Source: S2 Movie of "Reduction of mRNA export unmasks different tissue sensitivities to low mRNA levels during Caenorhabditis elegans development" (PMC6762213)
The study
The authors work with C. elegans carrying nxf-1(t2160ts), a temperature-sensitive allele with a single amino-acid substitution in the RNA recognition motif of NXF-1, a factor that carries mRNA out of the nucleus. They examine how this mutation affects embryos and the germline.

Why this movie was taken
It is part of the description of the mutant's embryonic development, made by 4D microscopy (repeated imaging over time) and compared with wild type (N2). Worms of both genotypes were grown at 15°C, the permissive temperature, then kept overnight at 25°C, the restrictive temperature, before embryos were selected. Two embryos lie side by side in one field: wild type on the left, nxf-1(t2160ts) on the right. The image is grey-scale transmitted light with the relief look of DIC; there is no fluorescent marker. No clock or scale bar is printed; the frame interval, total duration and focal plane shown are not stated. About half of the 1000 frames are repeats.

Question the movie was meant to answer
How does the development of an nxf-1(t2160ts) embryo compare with that of a wild-type embryo, in timing and in form?

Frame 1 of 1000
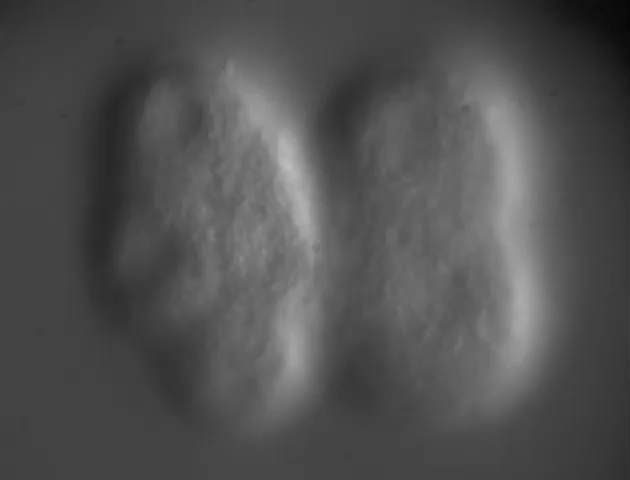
Two C. elegans embryos, wild type on the left and nxf-1(t2160ts) on the right, are starting side by side, so each stage of the mutant can be read against its neighbour. Each embryo is a small set of yolk-filled blastomeres inside a stiff eggshell, normally dividing on a nearly fixed schedule and then gastrulating, enclosing itself in epidermis and elongating into a worm. The first divisions run largely on mRNA and protein loaded by the mother; in other work, zygotic transcription begins at around the four-cell stage and is needed for normal gastrulation. NXF-1 takes mRNA out through nuclear pores, so weakening its RNA recognition motif could starve the cytoplasm of new messages. Because the mothers spent the night at 25°C, maternal provisioning may be affected too.

Both embryos appear to be in early cleavage: their cytoplasm is coarse with yolk granules, and there is no sign of tissues or a body axis folding. The wild-type surface is lobed, with clefts that probably mark borders between a few large blastomeres; the mutant has a shallow indentation along one side, perhaps also a cell border. This plane seems to graze the surface, hiding nuclei, so I can't count cells or call a delay yet.

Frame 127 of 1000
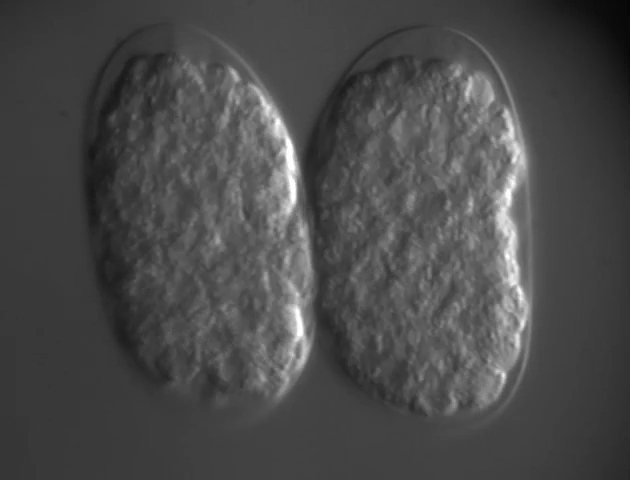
Both embryos have cleaved repeatedly, dividing a fixed volume of yolky cytoplasm into many small cells without growing. NXF-1 impairment has therefore not stopped the mutant's cell cycles, probably because maternal mRNA and protein still support these divisions, though the mutant NXF-1 may also retain some activity.

The mutant seems to run slightly behind. Midway through the interval it still had large blastomeres with smooth, yolk-free nuclei and clear borders, when the wild type was already more finely divided. Later, a deep notch separated rounded cells near one end of the mutant, while the wild-type outline was smoother. By now both are masses of small cells with scalloped edges inside clear eggshells, so the gap looks small. It could reflect slower cycles or simply a younger embryo at the start.

The mutant's side is broadly indented, perhaps from cell rearrangement, but one plane cannot show whether cells are moving inward. Neither embryo has visible organs or has begun to elongate.

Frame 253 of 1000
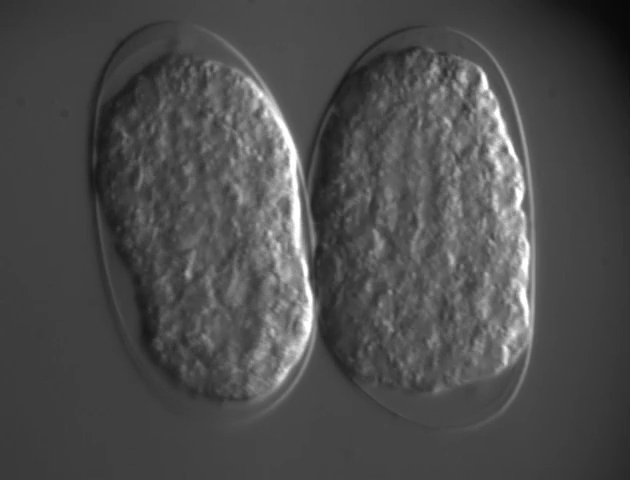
The wild type is passing from cell proliferation into morphogenesis. Its scalloped edge smooths over the interval, and by the end one flank has a shallow concavity toward one end, giving the embryo a bean shape. This is probably the ventral side at the start of elongation. In wild-type embryos, epidermal cells spread from the dorsal side, seal along the ventral midline, then contract around the body through their actin bundles. The smooth outer edge fits an epithelial covering, though its junctions can't be seen here.

The mutant is still ovoid and bumpy. Its ends bulged with rounded cells separated by clefts midway through, then it became more compact and drew back from the eggshell at one end. So its cells still rearrange and adhere, but no bend has formed. Poor export of zygotic mRNAs needed for epidermal differentiation could explain the lag, but so could a younger start. The mutant's earlier side indentation filled in, so it was not the beginning of body bending.

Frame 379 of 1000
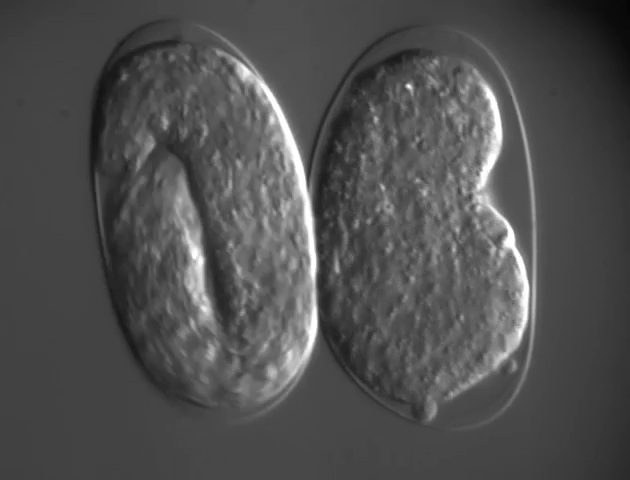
The wild type is elongating quickly. Its ventral concavity deepens into a fold, and the tail then grows forward along the belly until it lies alongside much of the trunk, at about twofold or slightly beyond. In wild-type embryos, actomyosin contraction in the epidermis squeezes the body circumferentially, turning width into length; later elongation also needs muscle. About two-thirds of the way through, when the tail reaches most of the way to the head, its pose starts to jump between successive views and its granules smear while the mutant's stay sharp and still. Its muscles have therefore probably begun to twitch.

The mutant only now bends: one flank flattens, then folds into a deepening notch, perhaps comma stage, roughly 75 frames after the wild type reached a similar bend. Its lag has widened, which a younger start alone explains poorly. The shape is abnormal too, with a lump beside the notch, a broad trunk, and rounded cells or fragments protruding at the end farther from the notch. If that larger lobe is the head, incomplete epidermal enclosure or weak adhesion there could let cells escape. Poor export of zygotic mRNAs could underlie this, but the movie doesn't test that.

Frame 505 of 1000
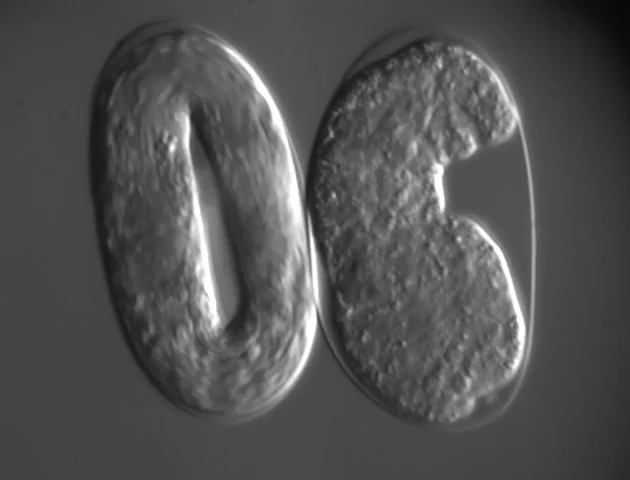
The wild type has become a slender, muscular worm folded inside its eggshell. It changes pose repeatedly: the trunk crosses itself, then a blunt body end swings into view, then the body settles into an open loop whose two limbs are much narrower than before. It is probably near or beyond threefold, although the hidden folds prevent a measurement. Rolling of this kind requires body-wall muscle, and in other work muscle tension transmitted to the epidermis is also needed to elongate past twofold.

The mutant does elongate, but slowly and unevenly. Its notch deepens into a wide gap as the midbody narrows and the smaller lobe, probably the tail, curls out to the eggshell, while the presumed head stays broad. Epidermal contraction therefore seems to work at least locally. Its granules stay sharp and its pose changes only gradually, so no twitching is evident. The lump beside the notch has smoothed away and the protruding fragments no longer stand out, which weakens my suggestion of an enclosure failure there.

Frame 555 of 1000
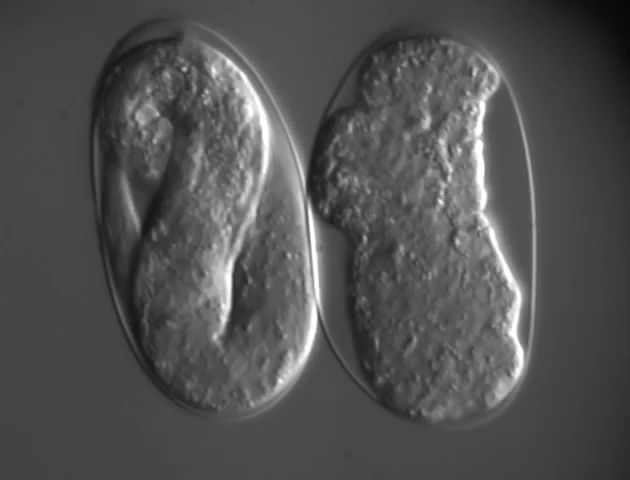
The mutant starts to move, about 215 frames after its neighbour did, so its body-wall muscle has probably begun to contract late. For most of the interval it only creeps: its outer flank, probably dorsal, buckles and a rounded bulge swells between two clefts. Then, between two successive views near the end, the trunk jerks, the deep notch on the opposite side opens, and within the last views it flattens to a shallow, scalloped edge. In other work, wild-type embryos first move by flipping between ventral and dorsal coils, mostly within about ten seconds per flip and without synaptic signalling (PMC9448323). A body bending dorsally in this way would open a ventral notch and crumple its dorsal side, which could explain the bulge as a fold. A weak epidermis pushed outward there is the alternative, and some roll could contribute; rupture is not visible.

The trunk is still short and broad, near 1.1 egg lengths along its midline, so muscle seems to start before the epidermis has lengthened the body much.

The wild type keeps rolling, with a blunt body end passing through view and the trunk finally thrown into an S-shaped fold. Its muscles and epidermis clearly work together.

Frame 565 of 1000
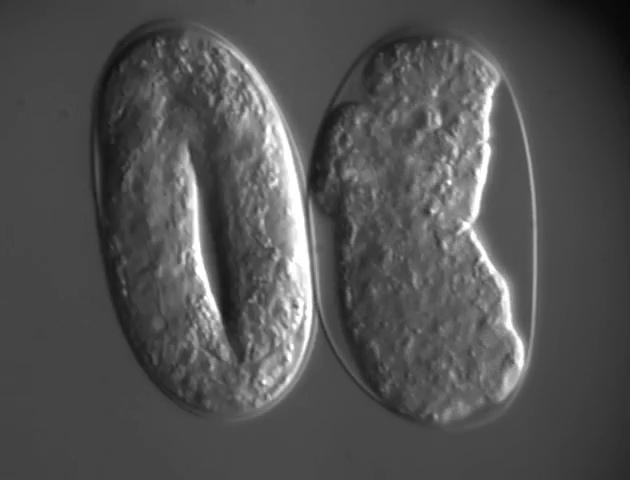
The wild type keeps using its body-wall muscles to roll inside the eggshell. In quick succession the S-fold opens, a tightly curled part of the body appears between the two limbs, a granule-filled section takes its place, and finally two smooth limbs lie side by side. The body bends sharply and recovers without bulging, so its epidermis holds the tissues together under muscle load. These are changes of pose, and further elongation can't be judged from them.

The mutant's movements are smaller. Its bulge persists as a rounded cap behind a clear cleft, but the second cleft becomes shallower as the neighbouring flank moves outward. On the opposite side the notch sharpens again, so the flattening of the last notes' interval was partly reversible. Opening and then re-closing the ventral notch is what weak, alternating muscle contraction would produce; a small roll could add to it. The lasting bulge fits dorsal tissue folded by this bending or held by a locally weak epidermis, and no tear is visible.

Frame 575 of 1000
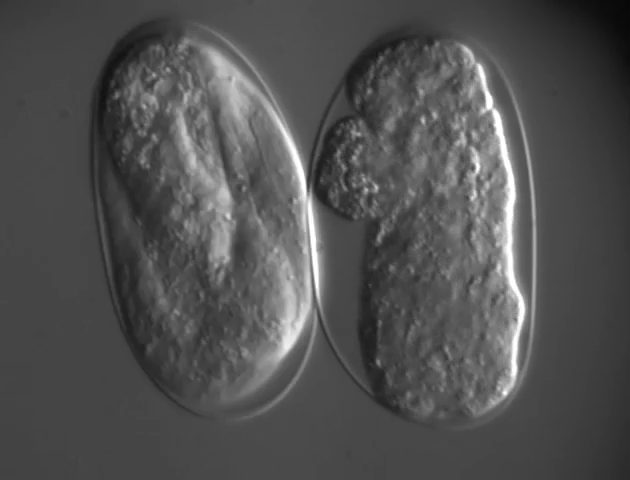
The mutant loses its ventral bend again, and this time more completely. The notch opens until that flank is nearly straight and close to the eggshell, while the opposite flank draws away below the bulge. Much of this happens between two successive views midway, with little change afterward, so it is a quick flexure rather than a steady relaxation. Both flanks move the same way, which fits the trunk bending toward its dorsal side, probably by muscle contraction, more than swelling. The bulge stays on its side and its clefts deepen, leaving a rounded, granule-rich lobe on a narrower base. That argues against a large roll of the embryo, though a small tilt could sharpen the lobe's granules. Because the clefts deepen just as that side shortens, the lobe is probably dorsal tissue folded by compression; herniation of inner, perhaps gut, tissue through weak epidermis remains possible, but cell identity and rupture aren't visible.

The wild type keeps rolling: a blunt body end appears, two limbs press together and part, then segments cross. Its epidermis contains this vigorous muscle work without bulging, whereas the mutant's short trunk creases when it flexes.

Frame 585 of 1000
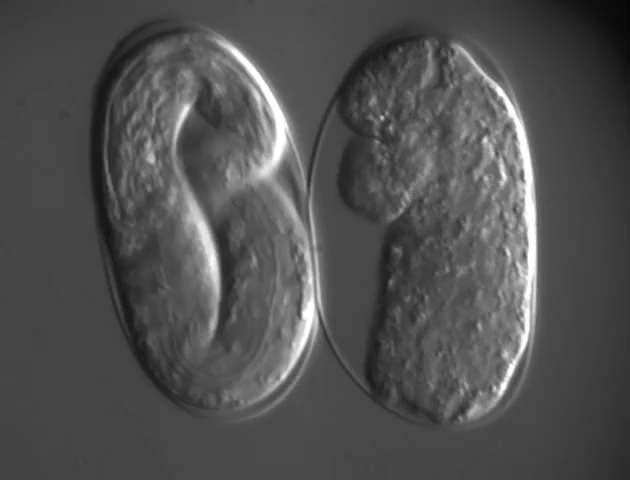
The mutant has now bent fully the other way. At the very start of the interval, between two successive views, its former ventral concavity rounds out against the eggshell and its scalloped edge smooths, while the opposite flank below the bulge draws further away. Afterward the embryo nearly holds this pose. A quick switch followed by a hold fits muscle contracting along the dorsal side, although a roll could contribute. The body stays broad and short, so little epidermal squeezing is being turned into length.

The bulge remains a rounded lobe between two clefts on the side now being shortened, but it pulls back from the eggshell and its sharp granules give way to a smoother surface. That weakens the case for herniating yolk-rich gut and favours folded tissue; a tilt or focus change could bring a different part of the lobe into view. Locally weak epidermis or poor adhesion remains possible, but no tear is visible.

The wild type keeps rolling, its slim limbs crossing, then folding tightly. A fine line along one limb, possibly the gut lumen, suggests an organized interior where the mutant shows only coarse granules.

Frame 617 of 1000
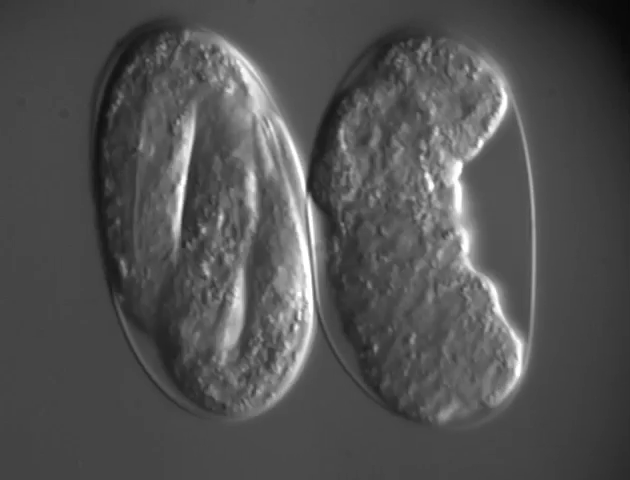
The mutant flips from its dorsal bend back to a ventral one. For most of the interval it holds the dorsal pose with only small shifts, while fine scallops form along its straightened, probably ventral flank. Near the end that flank begins to dent, and between the last two views it pulls far away from the eggshell into a wide, crinkled concavity while the opposite flank presses against the shell. The rounded bulge flattens as its side is stretched, leaving only a shallow cleft. It was therefore largely tissue folded by compression, which weakens the case for herniation. After earlier quick switches in the opposite direction, this large reversal makes alternating contraction of dorsal and ventral body-wall muscle the best reading, and the neighbour is still sealed in its own shell. A passive roll of a stressed body is less likely but not excluded. The body remains short and broad, still about 1.1 egg lengths along its midline.

The wild type keeps rolling and crossing its slim limbs. A sinuous line again runs along one limb, consistent with a gut lumen, and granule-rich stretches probably mark intestine. Its organs stay intact under muscle load.

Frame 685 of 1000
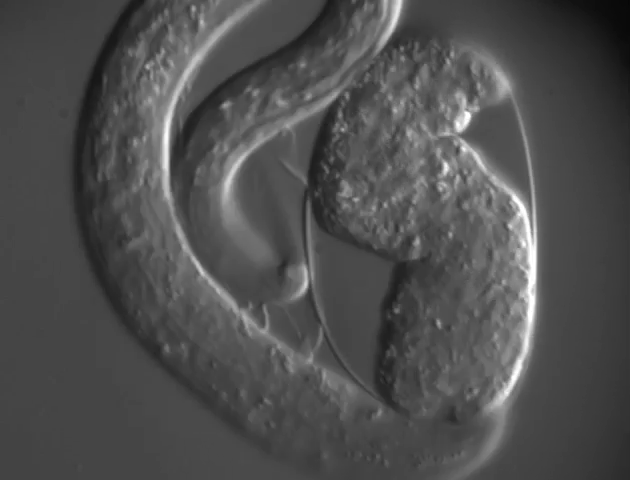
The wild type has hatched, completing embryogenesis. It keeps rolling in tight coils until the last two views, then abruptly appears as a long, uncoiled larva lying outside its shell and curving around the mutant. In C. elegans, hatching is thought to combine enzymatic weakening of the eggshell with muscular pushing; thin strands beside the larva are probably remnants of its shell and membranes.

The mutant stays inside its shell, short and thick, but is now at its most active so far. The smaller lobe, probably the tail, curls inward and hooks over; then the trunk bends the opposite way into an S, returns to a ventral C, and goes back to an S with a deep notch in the presumed dorsal flank. Both S poses appear while the neighbour is still inside its own shell, so a free larva cannot have pushed the mutant into them. Alternating bends like these resemble the dorsal-ventral flips of young wild-type embryos (PMC9448323), which makes working body-wall muscle likely. The body also lengthens a little, from about 1.1 to 1.3 egg lengths along its midline when the tail is hooked. Since it moves but gains so little length, the failure points more toward epidermis or its attachment to muscle than toward paralysis. The former bulge is no longer distinct.

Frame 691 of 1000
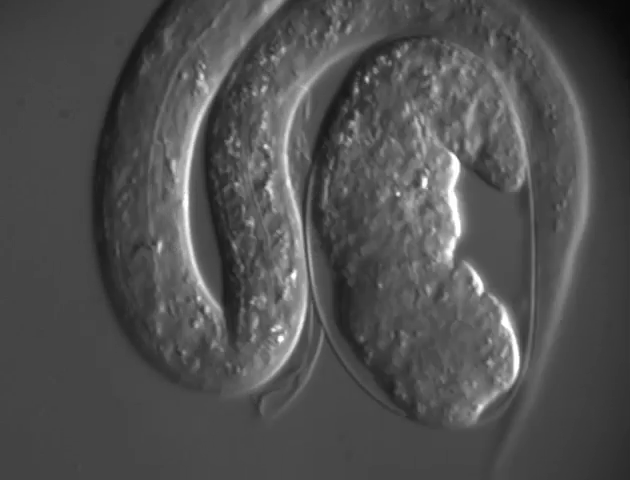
The mutant is bending under its own power, repeating the reversal it made before its neighbour hatched. It holds the S-shape for most of the interval, then straightens the deep notch in its presumed dorsal flank and curls the other way into a broad C, with the tapered, probable tail hooked along the shell. The neighbouring larva barely moves during that switch and the mutant's eggshell keeps its outline, so jostling is a poor explanation, although some roll could contribute. The inner flank buckles into irregular lobes, unlike the larva's smooth bends. Probably muscle is shortening a stubby body whose epidermis or cuticle doesn't constrain it evenly.

The wild-type larva threads around the mutant early on, then nearly settles, its tapering end, probably the tail, reaching beyond the mutant's shell. Long lines flanked by granules fit a gut lumen between intestinal cells, an organization still not discernible in the mutant.

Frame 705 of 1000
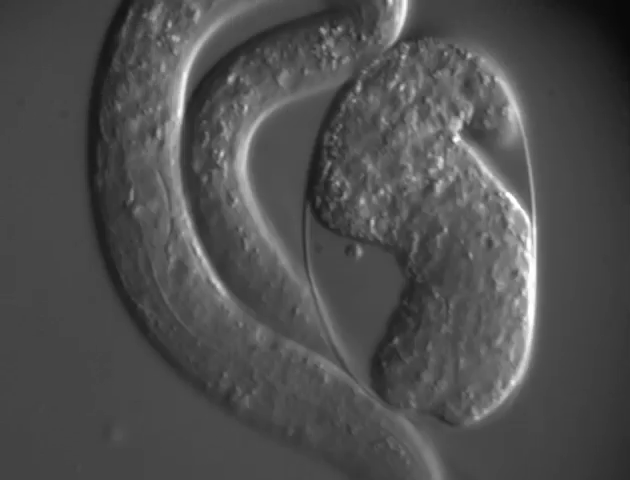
The mutant's muscles now drive a full reversal: having gone from S to C, the body returns to S, which strengthens the case for active bending over a passive slip. It first tightens the C slowly, as the probable tail slides along the shell and the inner cleft narrows, then within the last few frames flips. The presumed dorsal flank folds into a deep notch, the opposite flank presses against the shell, and the tail draws back and partly leaves focus. Because the tail's advance is undone, it was mostly bending rather than elongation. The lobes on the inner flank smooth out when that side is stretched, so they were largely compression wrinkles in a short, thick body.

A small round body lies in the newly opened space within the shell outline, possibly a shed cell or debris, though its depth is uncertain.

The wild-type larva folds, crosses itself and withdraws from the mutant's far side, showing coordinated muscle control. It could nudge the mutant, but the intact shell outline argues against strong pushing.

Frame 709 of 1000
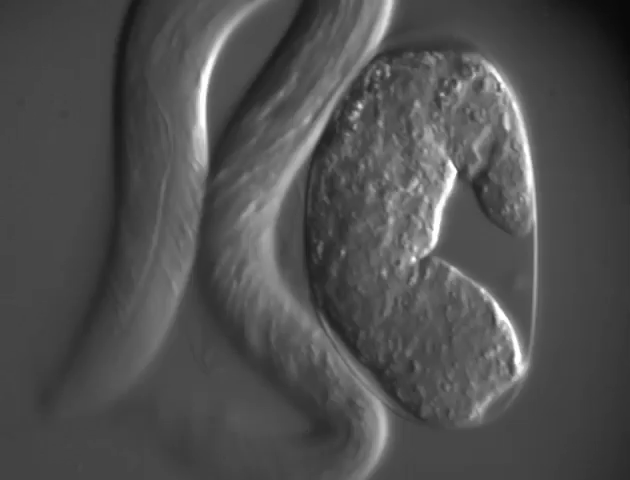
The mutant's body wall reverses its bend again, from S back to the broad C seen earlier, so its muscle appears able to contract alternately on opposite sides. It holds the S with little change at first, then switches between two successive views. The presumed dorsal flank fills out against the shell, the inner flank folds into an angular concavity, and the tapered, probable tail returns to focus along the shell. The larva wraps the mutant's far side while the S is still held, so close contact alone does not cause the flip. The larva pulls away as the flip occurs, so a nudge can't be excluded for this one switch, but the mutant made the same reversals while its neighbour was still enclosed and needs no push. The bend forms sharp kinks, fitting a short, thick body that folds rather than curves, with no obvious further gain in length.

The small round body disappears from view before the switch, so its origin stays unresolved.

The wild-type larva moves freely around its neighbour. Its contents now look streaked, probably from motion or a shallower focal plane, so they are no guide to organ structure here.

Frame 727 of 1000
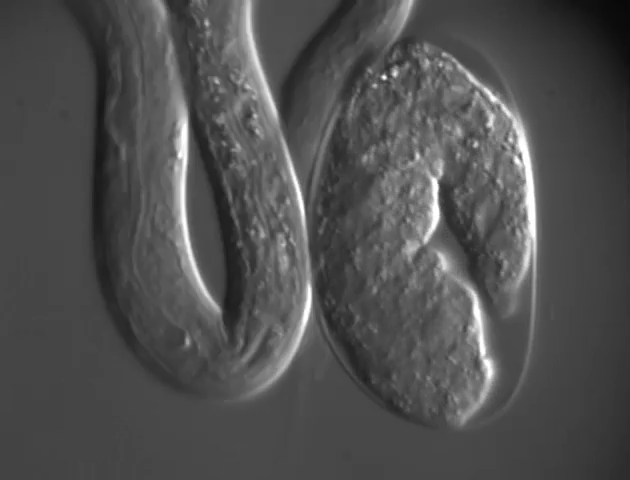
The mutant tightens its C slowly rather than flipping again. The probable tail slides along the shell toward the opposite lobe, narrowing the angular gap to a slanting cleft, while the broad, presumed head lobe draws back from the shell. This looks like sustained bending, probably with some slow epidermal squeezing, but tail advance was undone by an earlier flip, so it can't yet be called elongation. The tail tip also blurs as it tapers, so part of it may lie out of plane. The larva encircles the whole mutant midway without triggering a reversal, which weakens my suggestion that its nudges cause the flips.

The wild-type larva coils into hairpins and loops, bending sharply without losing its smooth outline. When its interior comes into focus, two rows of granules flank a clearer midline, fitting intestinal cells around a lumen. The mutant's granules remain scattered, with no recognizable gut; poor export of differentiation mRNAs could explain that, but the movie doesn't test it.

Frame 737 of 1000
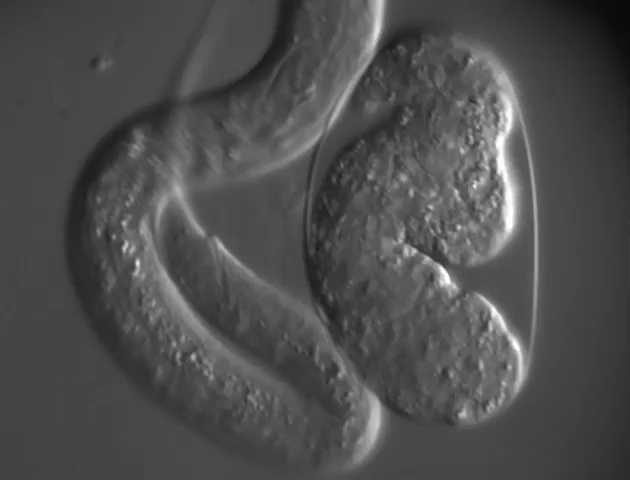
The mutant's body wall switches posture again after a long hold, this time into a new shape. It keeps the C through most of the interval, then between the last two views its tail end leaves the shell on the ventral side and a recess opens in the presumed dorsal flank at that end, while the broad, presumed head lobe swings outward. The ventral fold in mid-body stays deep, so this is roughly the mirror image of the earlier S, in which the deep notch was dorsal. The thick, scalloped lobe now facing the head lobe is probably folded hindbody trunk, with the tapered tail tip swung to the dorsal side and partly out of focus. That fits contraction of dorsal muscle near the tail while the mid-body stays ventrally bent, so different stretches of body wall can bend oppositely. The larva whips around the mutant earlier without changing it; it is repositioned by the time of the switch, so a nudge isn't excluded, but the shell keeps its outline.

The wild-type larva, in contrast, bends into a tight hairpin and keeps a slim, smooth body. A small nick where its body narrows toward a thin, whip-like tail is probably the anus, another sign of a finished gut.

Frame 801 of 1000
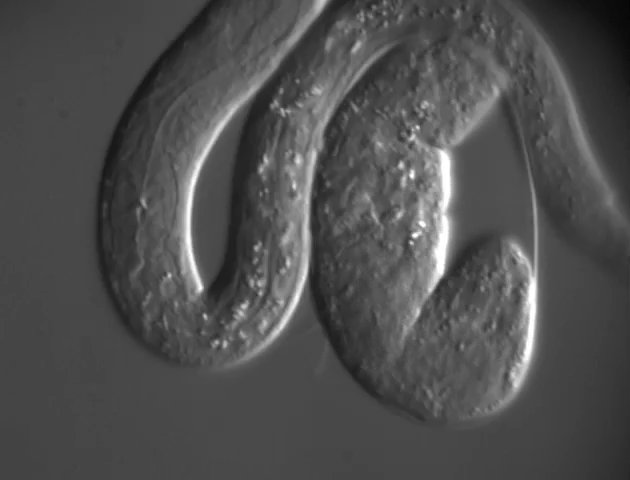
The mutant's tail end first stays hooked back over the presumed dorsal side as a small curled lobe, while a thick fold of hindbody bulges ventrally above the deep mid-body crease. Then, between two successive views, the tail swings back to the ventral side, its lobe reaches toward the shell near its own end, the trunk bulge recedes and the body opens into a broad C. This is the last large reversal of the interval. After a long near hold, the presumed head lobe curls inward along the shell, leaving a sharp cleft beside a straight inner flank. The deepest crease thus shifts from mid-body to the head side, which fits contraction of different stretches of body-wall muscle rather than one fixed hinge. The trunk looks more evenly narrow and measures about 1.4 egg lengths along its midline, a modest real gain over its first bends. The larva encircles it repeatedly during the hold without causing a flip, so contact matters little. Bright, refractile granules are now dense in the midbody and sparse in the head lobe. Gut granules are intestine-specific in other work (PMC2891664), so some intestine has probably differentiated, though no lumen is visible. The mutant remains unhatched.

The wild-type larva coils freely. Fine cross-ridges on its surface are probably cuticle rings or bending wrinkles, and granules again flank a midline resembling gut lumen.

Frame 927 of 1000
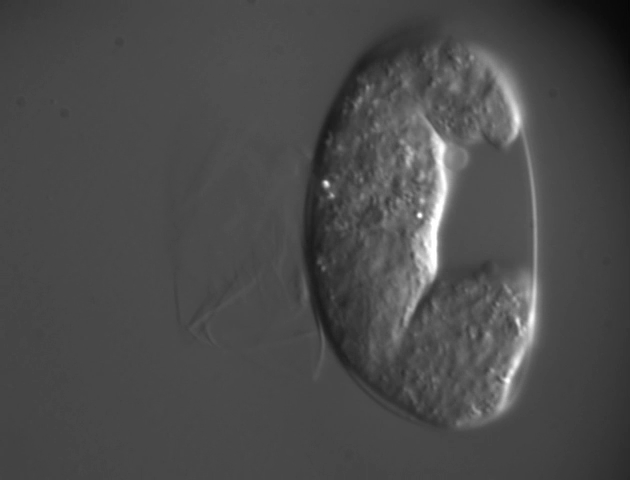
The wild-type larva has crawled away, sweeping past in a blur early on and leaving only its thin, collapsed shell and membranes. The mutant remains arrested in form inside its own intact shell, short and thick, with no sign of hatching and no visible gut lumen, though refractile granules stay concentrated in its midbody.

With its neighbour gone, the mutant still bends slowly. The blunt, probable tail lobe curls inward and the crease at its base deepens, while the presumed head lobe loses its tapered tip and becomes broad and blunt, its outer flank briefly dimpling in from the shell. Contact cannot explain these changes, so weak muscle contraction or epidermal tension is likely, perhaps with some slow rolling. No abrupt S-to-C reversal appears, but the last one came well before the larva left, and the first ones came before it hatched. The quiet is therefore better explained by declining muscle activity, or by a normal lull in embryonic movement, than by the loss of a neighbour's nudges.

A small, pale round body appears beside the tail crease at the end. It could be a shed cell or a bleb from weak epidermis, but its origin isn't visible.

